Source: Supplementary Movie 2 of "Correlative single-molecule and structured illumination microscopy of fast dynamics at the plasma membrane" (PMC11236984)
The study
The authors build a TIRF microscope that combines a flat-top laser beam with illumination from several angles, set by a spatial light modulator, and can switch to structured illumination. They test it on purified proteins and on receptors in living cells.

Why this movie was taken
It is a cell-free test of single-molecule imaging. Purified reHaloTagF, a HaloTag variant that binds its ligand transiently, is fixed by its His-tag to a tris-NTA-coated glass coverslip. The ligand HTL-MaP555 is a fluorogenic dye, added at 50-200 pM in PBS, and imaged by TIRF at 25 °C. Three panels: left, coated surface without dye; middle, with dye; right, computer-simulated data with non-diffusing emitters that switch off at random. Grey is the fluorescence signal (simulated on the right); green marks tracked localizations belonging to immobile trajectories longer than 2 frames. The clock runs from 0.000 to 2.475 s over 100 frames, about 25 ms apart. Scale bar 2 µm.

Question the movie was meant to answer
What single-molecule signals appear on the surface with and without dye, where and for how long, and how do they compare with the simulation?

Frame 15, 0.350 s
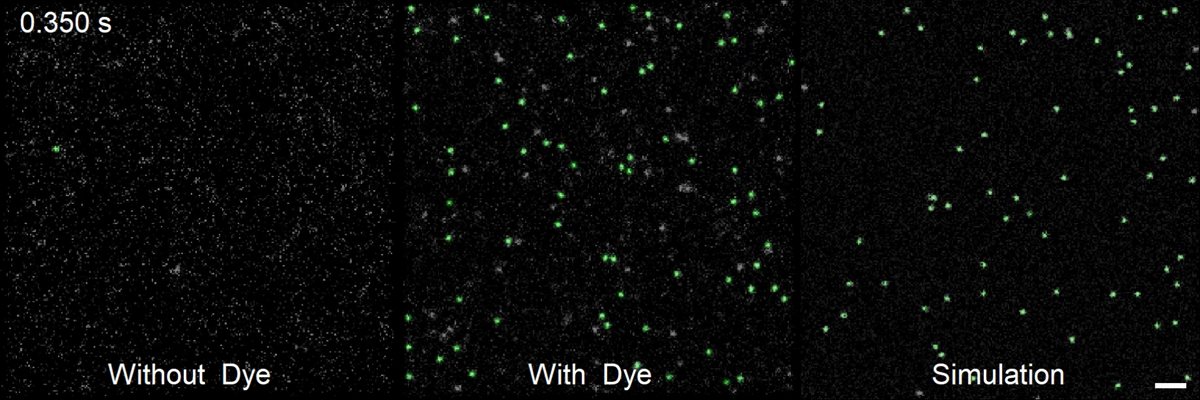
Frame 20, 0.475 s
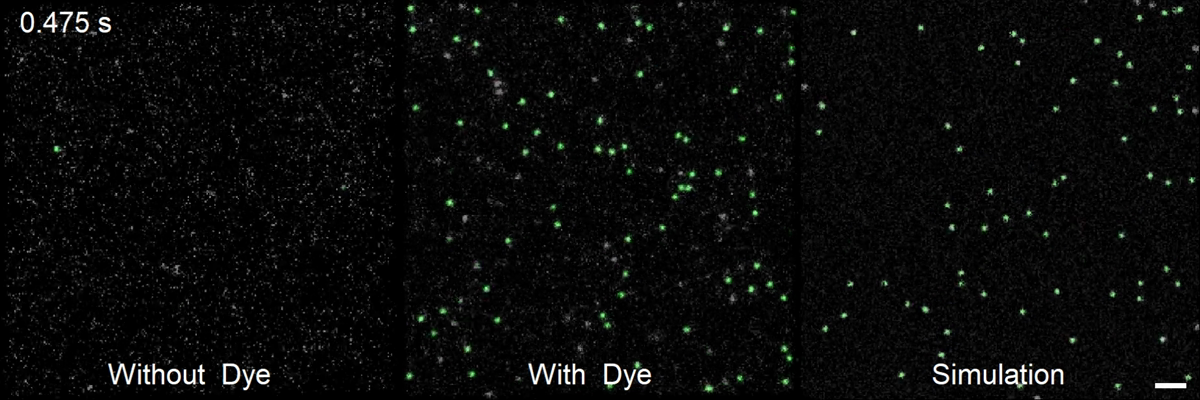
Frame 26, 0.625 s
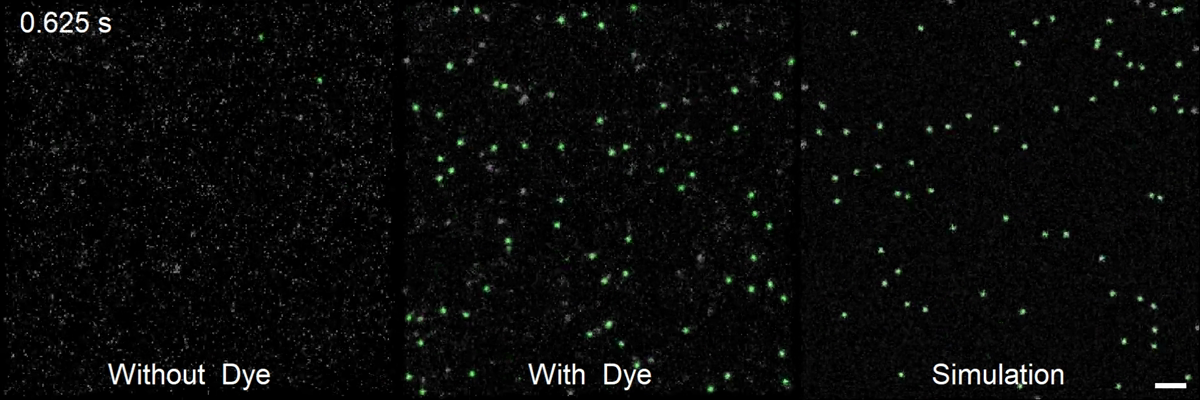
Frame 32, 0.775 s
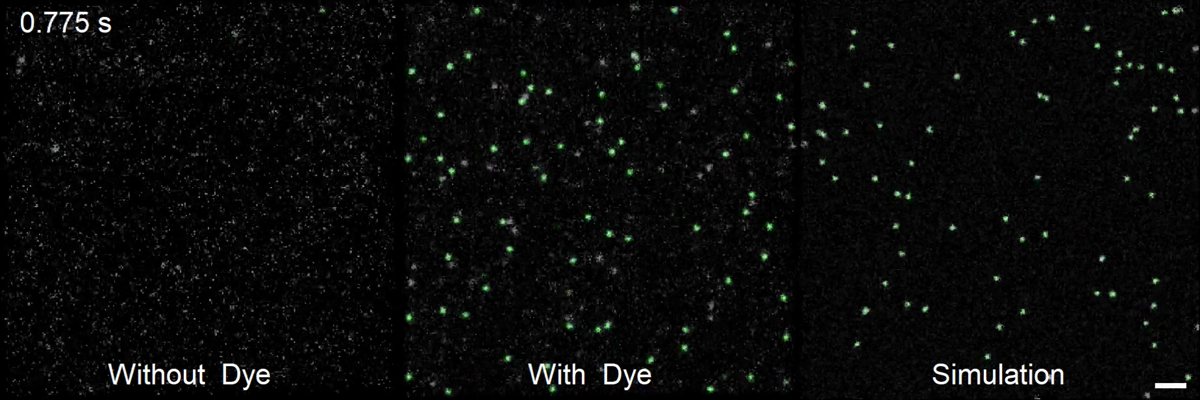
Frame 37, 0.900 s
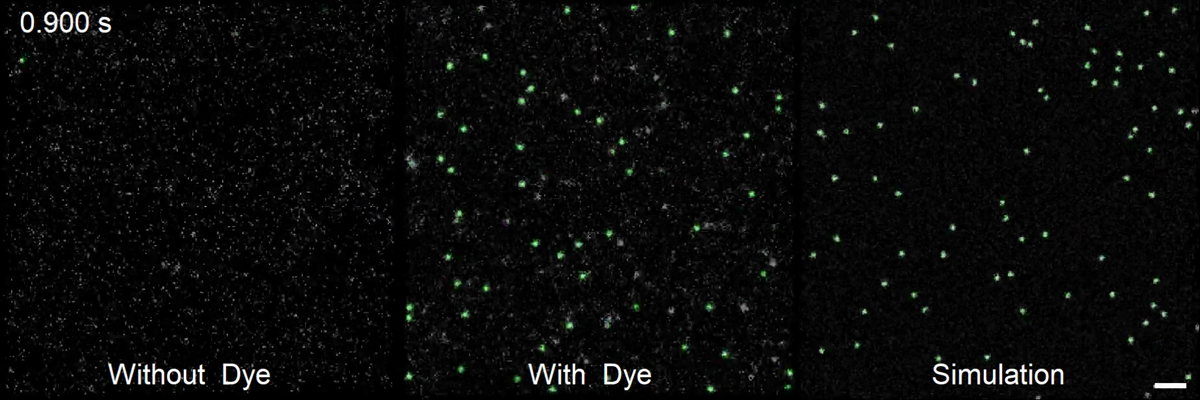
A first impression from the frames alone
One small patch emits almost continuously by repeated lighting at two nearby sites plus several neighbours. Seen in the sampled frames: one site is lit from about 0.35 to 1.25 s, dims and drops out, and is lit again at about the same place near 2.05, 2.175 and 2.325-2.475 s. A second site about 2 µm away lights separately near 0.625, 1.05, 1.325-1.40 and 2.325-2.375 s. Between about 1.55 and 2.05 s several other emitters occupy the same patch, one about 0.4 µm from the first site. The two recurrent sites often look dimmer than typical emitters. Inference: a sticky or protein-rich patch, a blinking impurity, or a protein with unusual exchange. My instantaneous neighbour analysis found no clustering, but it would miss a patch that is reused over time. At the binding rate of a related system, rebinding of one protein this often is unlikely at 200 pM.

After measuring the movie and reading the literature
Two "relighting" spots never actually went dark
Two spots that seemed to switch on and off repeatedly on a dye-washed protein surface were glowing faintly the whole time; mainly the green marker added by the tracking software came and went.

What could not be tested comes first: no other movie shows this surface, the same field before dye is not shown, and 2.5 s is too short to tell an impurity from a long-stuck dye.

On this cell-free surface a fluorogenic ligand lights up when it lands on an immobilized HaloTag variant. The first reader saw two sites 2 µm apart light repeatedly, with several neighbours, and suspected a sticky patch, a blinking impurity or unusual exchange.

The green marks do recur as described, at site 1 at the same position to about 20 nm. But green is an overlay drawn by the tracking software. In the red channel, which lacks it, both sites stay above background in 100 of 100 frames. Unmarked frames free of bright neighbours tell the same story: 16 of 16 and 48 of 48 are lit. Where an emitter really leaves, the same measure falls to zero within two frames. The light is not perfectly even: site 2 dims near frames 59-69.

Why does the mark vanish? The Methods state a 100 nm search radius, no gap closing and a three-frame minimum. Applied to my own fits with a brightness cut, that rule reproduces 78% and 87% of the marks; without the cut it fails, and the cut was chosen after the fact. Marks also drop when the spot is weaker or a neighbour is close. Position jumps differ at site 1 but not at site 2. The authors' exact settings for this overlay are inferred.

Across the panel, green tracks reuse positions more than chance allows, 65 pairs against 27. In 44 of the 65 the gap stays lit. Joined, 20 remain against 24 expected, and other cuts agree. No excess of rebinding is detectable in this movie. The patch holds four emitters where the average is 3.6; its neighbours are real, ordinary events.

What the steady spots are is untested. Persistent spots of their brightness occur without dye, 3 against 5 with dye, which favours surface fluorescence, a known nuisance on glass. Against this, the three brightest occur only with dye, and panel contrast is uncalibrated. The paper plots a minor dim population it does not explain in the passages read; a link is untested.

Verdict: the marks recur, the light does not go out. Overlay artefact, low interest.

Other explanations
(a) One protein rebinding ligand: about 0.02 at these sites. Needs dark gaps; none seen. At 200 pM and a related kon of about 1e7 /M/s (MaP555-Hy5/dHaloTag7, PMC9912333 Table 2) one site rebinds about every 500 s (calculation); the rate for this pair was not found.
(b) Sticky or protein-rich patch: about 0.04. 4 emitters within 1 µm against a mean of 3.57 (51st-71st percentile), variance/mean 0.97 over the panel.
(c) Blinking impurity: about 0.03 for full blinking. Partial or sub-25 ms dimming is not excluded (site 2 dips).
(d) Long-lived bound or stuck dye: about 0.35 for identity. Favoured by the three brightest persistent spots occurring only with dye; 2.5 s cannot separate it from an impurity.
(e) Compression ghost: under 0.02. Other spots vanish to about zero in one or two frames.

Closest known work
Nearest: PMC6210800 (opened by passages): fluorescent impurities on coverslips mimic target molecules, about 2e7/cm2 = 0.2 per µm2 before cleaning at 532 nm. Same kind of nuisance; here about 0.03 per µm2 at the lowest cut, lower power, identity not shown. PMC12982735 (opened): linking only consecutive frames gives wrong binding times in DNA-PAINT unless short gaps are bridged; same class of analysis error, there ascribed to photophysical blinking, here to lost marks. PMC9912333 (opened): exchangeable HaloTag ligands with rates of a related MaP555 pair. PMC11701368 (opened): exchangeable ligands for live-cell tracking, not a fixed surface. What is left as new: only that this movie's overlay makes steady spots look recurrent; nothing biological.

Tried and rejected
Repeat positions of green tracks: 65 pairs within 2.5 px against 27 expected (95% range 17-38) in the dye panel, 16 against 12 in the simulation; at first this looked like real rebinding. After joining pairs whose gap stayed lit (44 of 65), 20 remain against 24 expected (15-34). Robust to the lit/dark cut: at 0.2, 0.35, 0.5, 0.6, 0.7 of lit level, 48, 44, 40, 38, 30 gaps are lit and 17, 20, 23, 23, 24 pairs remain, all within chance; also at radii 1.5 and 4 px (11 vs 8.7, 59 vs 62). Patch enrichment: none. Linking rule alone as cause of dropout: rejected, kappa 0.28 and 0.04 without an amplitude cut.

